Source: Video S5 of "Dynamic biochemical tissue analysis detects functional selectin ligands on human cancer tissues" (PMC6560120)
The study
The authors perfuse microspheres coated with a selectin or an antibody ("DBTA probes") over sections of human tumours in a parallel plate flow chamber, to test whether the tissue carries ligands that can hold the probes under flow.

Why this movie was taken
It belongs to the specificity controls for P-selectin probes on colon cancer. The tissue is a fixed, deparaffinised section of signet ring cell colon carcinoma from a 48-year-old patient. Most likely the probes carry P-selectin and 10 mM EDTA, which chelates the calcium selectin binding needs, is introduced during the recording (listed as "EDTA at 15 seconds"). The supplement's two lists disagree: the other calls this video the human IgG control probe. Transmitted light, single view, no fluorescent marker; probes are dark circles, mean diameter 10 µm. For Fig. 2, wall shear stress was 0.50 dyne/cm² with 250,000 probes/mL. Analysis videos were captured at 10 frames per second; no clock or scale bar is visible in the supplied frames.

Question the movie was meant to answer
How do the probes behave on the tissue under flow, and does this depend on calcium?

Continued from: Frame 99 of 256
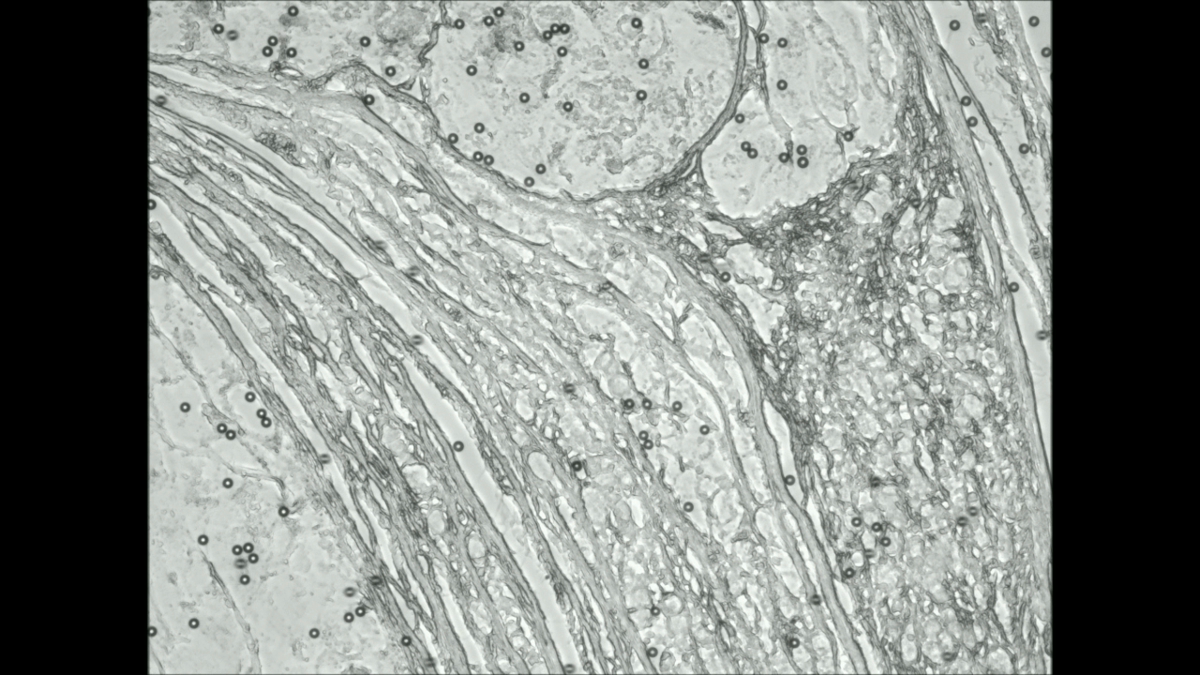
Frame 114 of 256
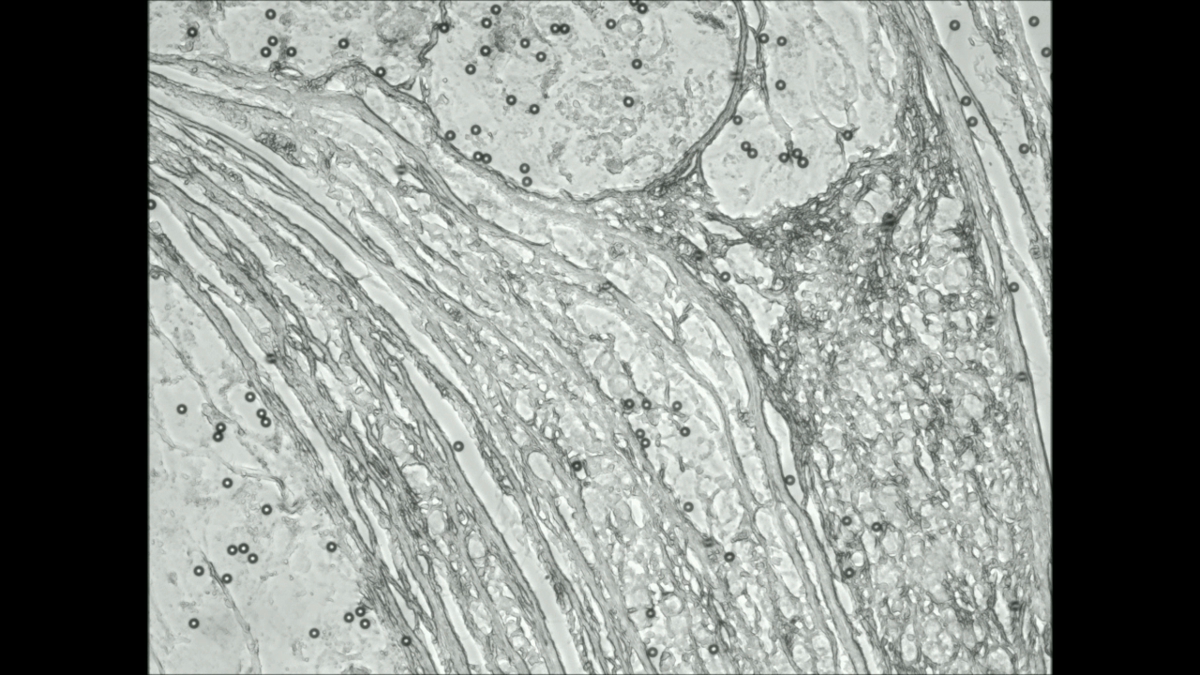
The probes' bonds still turn over and the pools still catch beads, so at about 11 s (stated rate) nothing points to lost calcium. In the rounded pool several beads roll two to three diameters while others there stay put, and beads in the neighbouring pool to its side roll about two.

In the large pool, one bead creeps steadily over four to five diameters until it leaves view, a rolling exit rather than an abrupt release. Another slips about a diameter within two or three frames, then rests against its neighbour, so contact between beads, or more ligand there, can pause rolling. A bead coming off the stroma onto the pool's edge slows to several diameters in 0.3 s, probably mid-capture.

The stroma also gains two slow beads, while one leaves a fibrous band and another leaves the cell-rich cluster. Turnover therefore remains local; chelation should instead weaken selectin contacts across all regions, sparing only mechanically lodged beads.

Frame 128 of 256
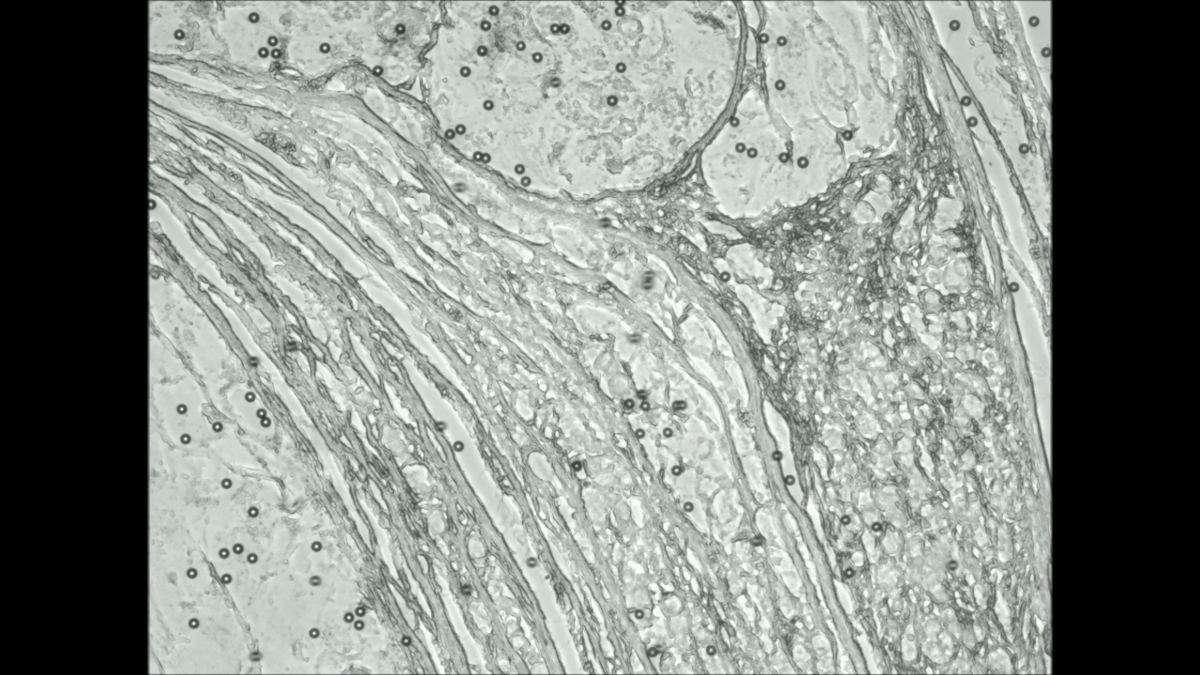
The probes' bonds still support rolling, but three mucin-pool contacts loosen or fail. In the rounded pool a creeping bead jumps about three diameters to its slower neighbour and is gone within a few frames, while that neighbour creeps on. A smeared bead just downstream is probably the same one. Touching another bead therefore need not pause rolling, as suggested earlier; here the bonds probably failed first.

A touching pair in the large pool parts, one bead ending about three diameters ahead, and the smaller pool's cluster loses one of its three near the end. Elsewhere in the rounded pool a bead rolls steadily under two diameters toward a fixed one at the rim. In the stroma a bead moves quickly, then almost stops, as if re-bonding or snagging.

More smeared beads now cross the section, but most held beads remain, so increased supply explains them better than mass release. At about 13 s, chelation still shows no clear effect.

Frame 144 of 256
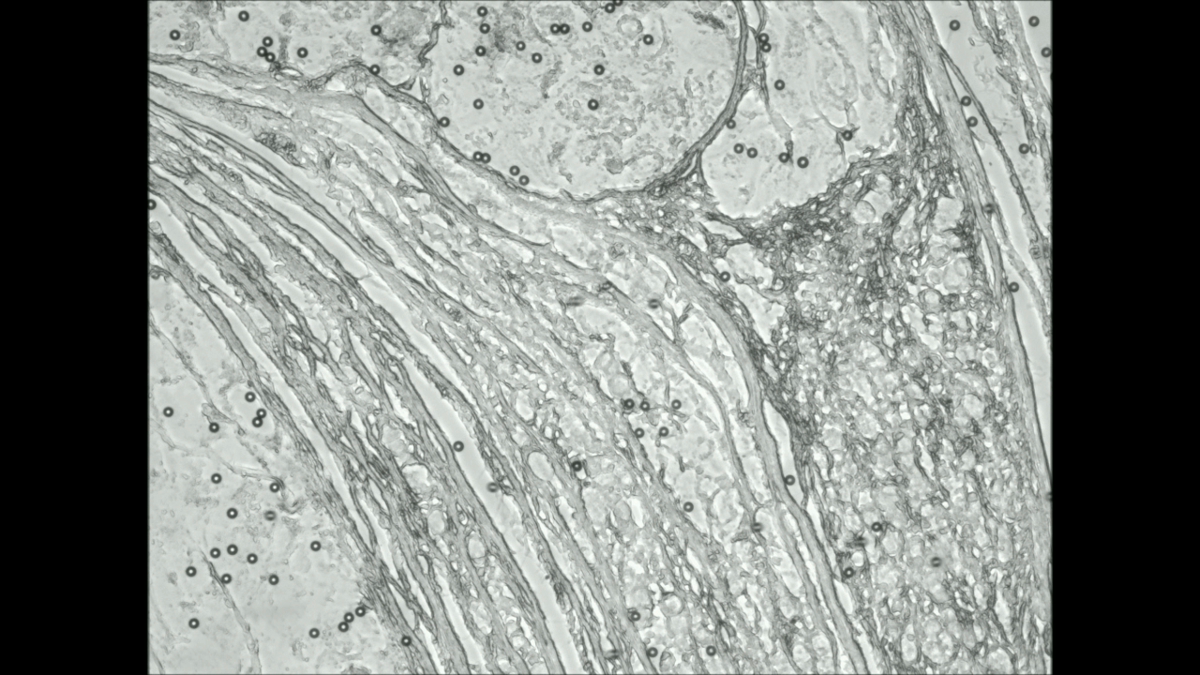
The mucin is still capturing probes, and in the large pool it shows the braking stage clearly. One bead comes off the stromal edge at about five diameters in two frames, slows to about one diameter over the next three, then creeps by less than that. Progressive slowing in open mucin, with no held bead just ahead, fits bonds building up under the bead better than shielding by a neighbour. A second bead, probably the smear seen crossing the stroma, is almost stopped two frames later.

Rolling continues at about two diameters in the rounded pool, its neighbour and the large pool. One large-pool bead hardly moves at first, then speeds up and creeps out of view, as if its bonds thinned without failing all at once.

The stroma and cell-rich region lose a few beads, and one of a pair at the rounded pool's rim is gone. These losses remain scattered. At about 14 s, just before the listed EDTA time, fresh capture suggests that calcium is still available if P-selectin is the holder.

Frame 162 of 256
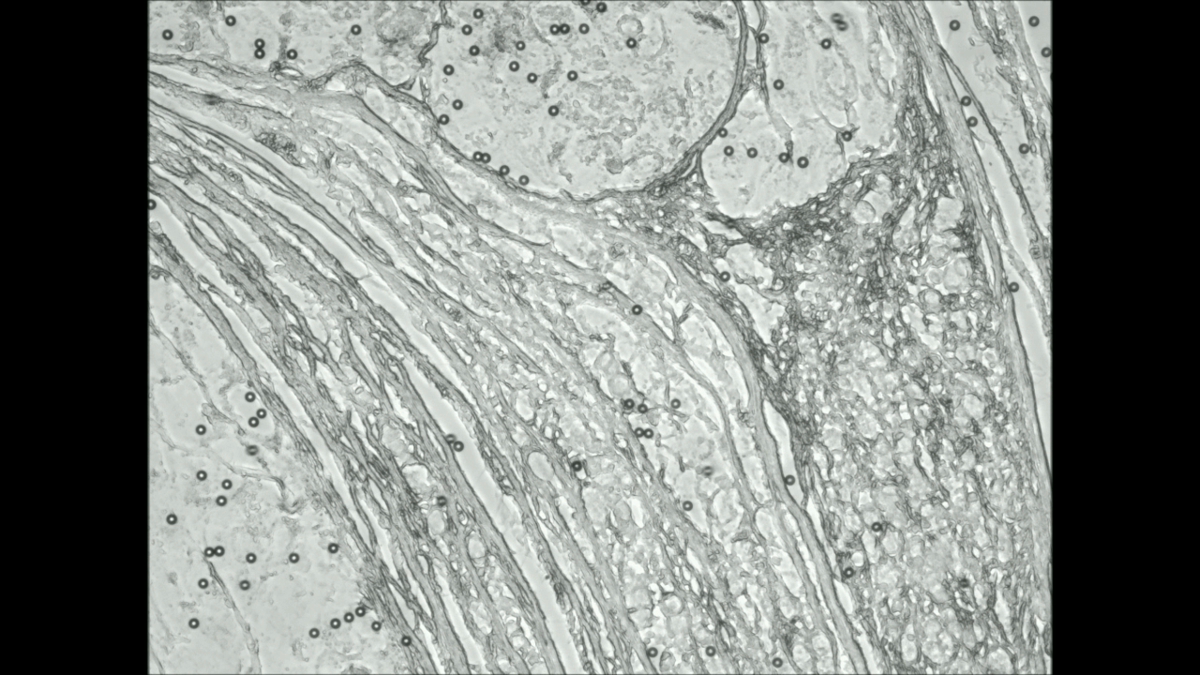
The mucin still holds most probes and catches new ones, but some bonds in the large pool seem to loosen at the end. One bead comes off the stroma there, brakes into a creep, then skips about three diameters in the last 0.3 s and draws level with a slower bead. In the same moment a bead that had barely moved all interval slides over two diameters, another creeping bead jumps about as far, and a fourth slides out of view. Several neighbours hardly change pace, and freely passing beads keep their usual speed of about six bead diameters per frame, so a flow surge does not explain the slips.

At about 16 s, just past the listed EDTA time, this could be the first calcium loss, thinning the bonds under weakly held beads first. Chance turnover has produced similar slips before.

Against general release, a second bead settles at this pool's stromal edge, another slows in the stroma, and beads in the rounded pool still roll one to nearly four diameters. Beads beyond the cell-rich region stay fixed.

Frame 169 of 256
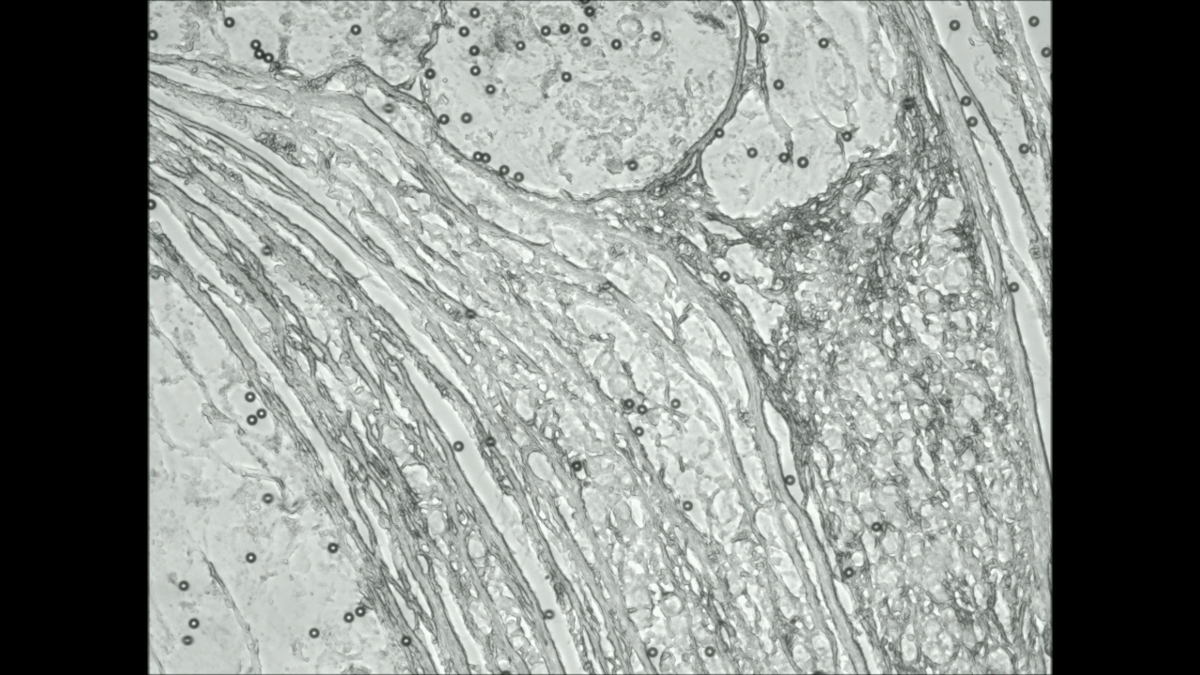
The large pool is losing its hold on the probes, the first clustered release of the movie. About 13 of its 23 beads leave within 0.7 s, most in the first three frames: one slips about three diameters, a touching pair that had held still lets go together, and others are swept away from the stroma. The slips at the end of the last interval now look like the onset, rather than chance turnover.

At about 17 s, just after the listed EDTA time, calcium loss from P-selectin fits: lost bonds would no longer re-form, so the remaining few fail together. The rounded pool keeps most beads, but several speed up to about four diameters, and a stromal bead that was holding slides away. The unevenness may reflect where EDTA arrives first or local ligand density. Stronger drag is not the cause, because passing beads travel about five diameters per frame, slightly slower than before. A cluster near the large pool's stromal edge, rim beads and beads beyond the cell-rich region stay put, perhaps lodged mechanically or not yet depleted of calcium.

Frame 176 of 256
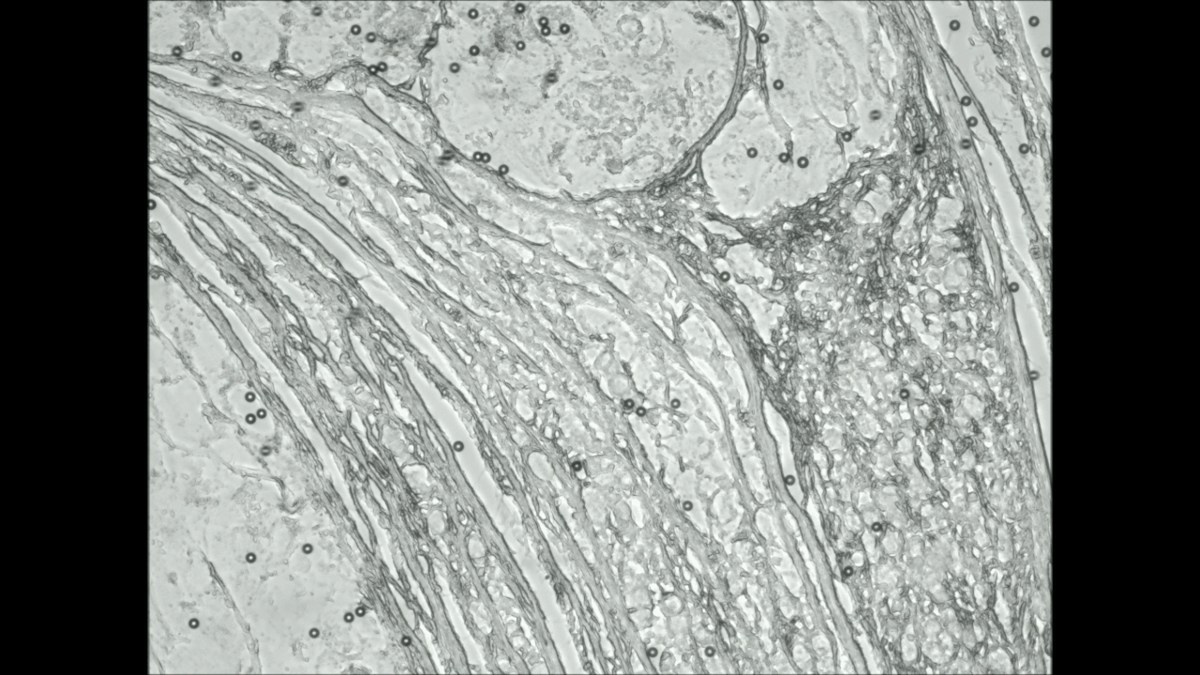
The release has spread to the rounded pool, so the probes are losing their hold across the mucin, as calcium chelation would produce. Of roughly twenty beads there, about ten remain in the pool after 0.7 s. Some slide into the neighbouring pool, whose own cluster of three breaks up. On the lower rim, a long-held bead slips against its neighbour and leaves, while two passing beads sweep by uncaught. In P-selectin, losing calcium would stop new bonds forming, so a rolling bead runs out of contacts.

Some stromal beads also go, one sliding about six diameters per frame. The large pool, already depleted, keeps its last ten beads, although one of them slides over two diameters.

The two pools lie in different lanes of the flow, so a slanted EDTA front could have reached the large pool first. Stromal beads upstream in its own lane still hold, however, so arrival order alone explains the unevenness poorly and local bonding probably contributes. Several smaller-pool beads, a rim pair and beads beyond the cell-rich region hold still, and passing beads move no faster than before, so the release does not come from a flow surge.

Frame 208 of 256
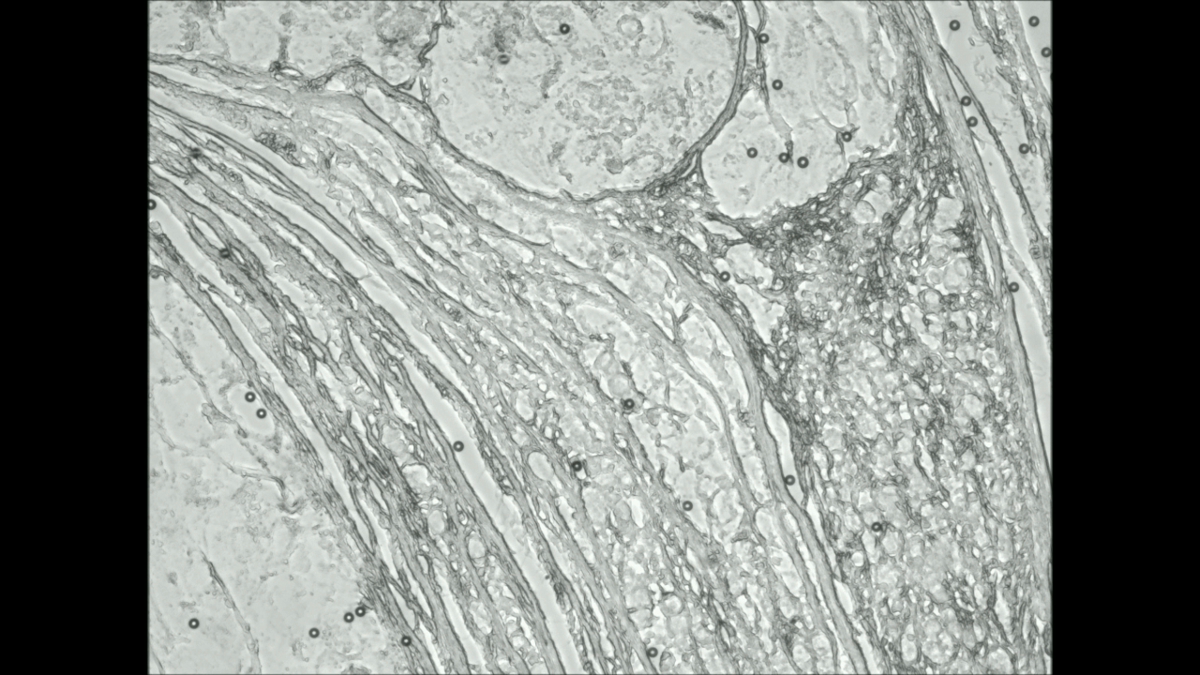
The mucin has lost almost all its rolling probes and now holds mainly beads that do not move, as expected once P-selectin can no longer rebind its ligands without calcium. Of about ten beads left in the rounded pool, one stays fixed, the adjoining pool empties, and three more leave the large pool. Most losses come early, and stromal beads that had outlasted the large pool's rollers also go. The pair on the rounded pool's rim holds for over a second and then goes within half a second, so the earlier suggestion of lodging looks wrong there; having more bonds could explain the delay.

Passing beads show that flow continues at its earlier speed, but they are fewer and none is clearly caught. Both a bead-poor buffer and disabled selectin could contribute.

The beads left in the large pool, the smaller pool and parts of the stroma keep their places. They are probably snagged or stuck by calcium-independent contacts, though slow EDTA access remains possible. At about 21 s, this selective loss of rollers favours the P-selectin/EDTA identification over the IgG control.

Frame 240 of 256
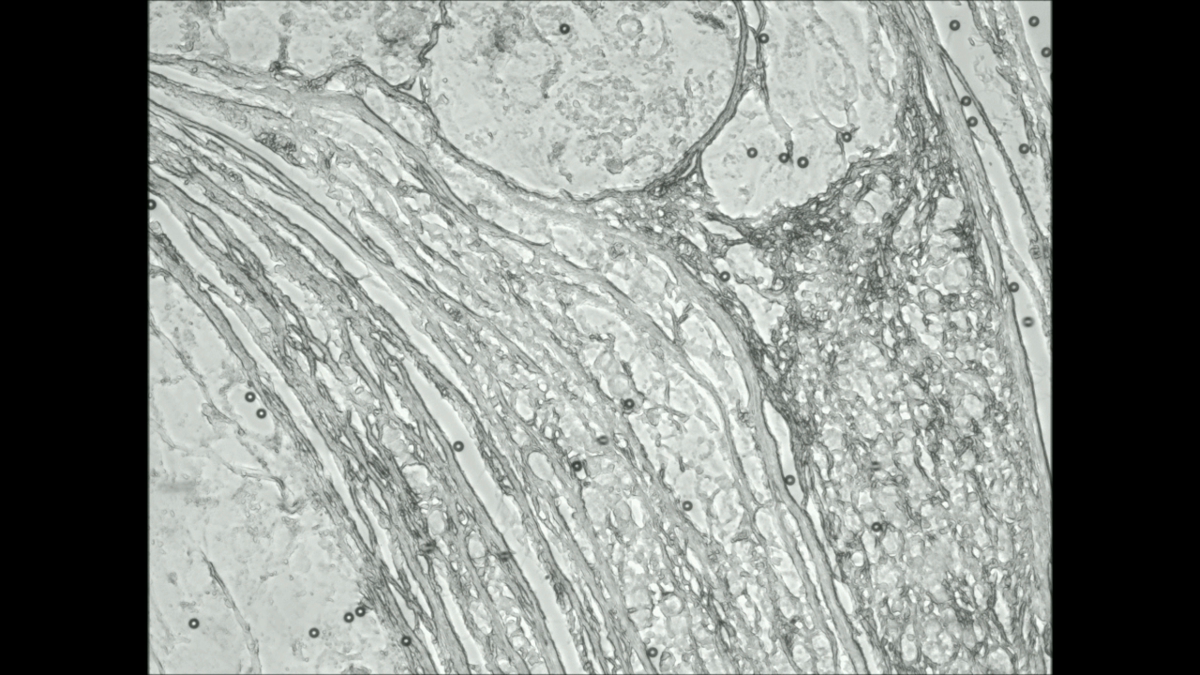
The mucin and stroma can no longer catch probes, although beads still reach them, as expected if EDTA keeps P-selectin's lectin domains stripped of calcium. Smeared beads cross the rounded pool, the large pool, the stroma and the cell-rich region. A few look fairly sharp in the rounded pool, but none creeps or stays there. Several are still passing at the end, so the bead-poor buffer suggested earlier cannot by itself explain the lack of capture; lost bonding explains it better.

One held bead, in the narrow strip beside the partition between the rounded and smaller pools, stays for about half a second and is then gone. Essentially every other held bead keeps its place for about 3 s, including those in open mucin. With rolling gone, what remains is probably calcium-independent sticking or snagging. Slow EDTA access becomes less likely at about 24 s (stated rate), since these beads have resisted for several seconds beside sites that let go.

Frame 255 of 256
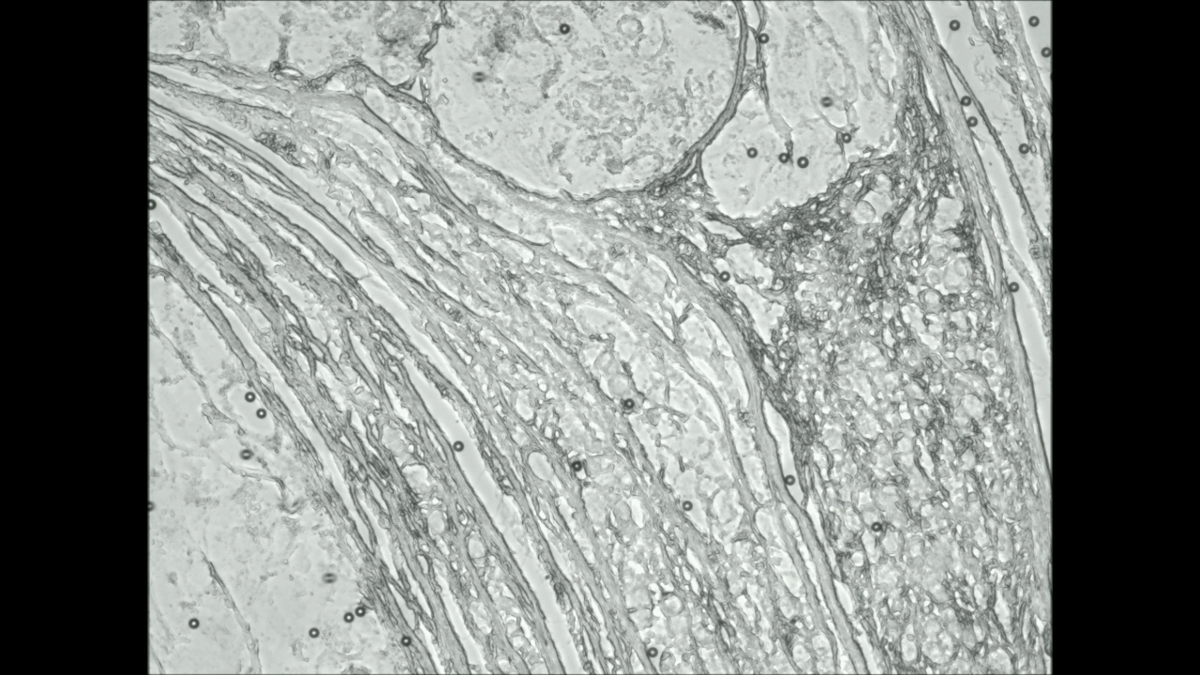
The tissue can no longer slow passing probes, and the contacts that survived the release hold firm to the end. All of the roughly thirty held beads, including the smaller-pool cluster and those beyond the cell-rich region, keep their places for another 1.5 s. Meanwhile smeared beads cross the stroma, cell-rich region and pools, and none clearly brakes, creeps or stays. The few near the large pool in the last frame arrive too late to judge.

Over the whole movie, rolling, capture and most holding ended soon after the listed EDTA time while beads and flow kept coming. That fits P-selectin on the beads binding glycan ligands preserved in the mucin and parts of the stroma, with calcium needed for each bond to re-form. The IgG control explains the early rolling poorly. The immobile remainder is probably nonspecific sticking or snagging, so counting every attached bead would overstate selectin binding. Restoring calcium would test whether the loss is reversible; this movie does not show that.

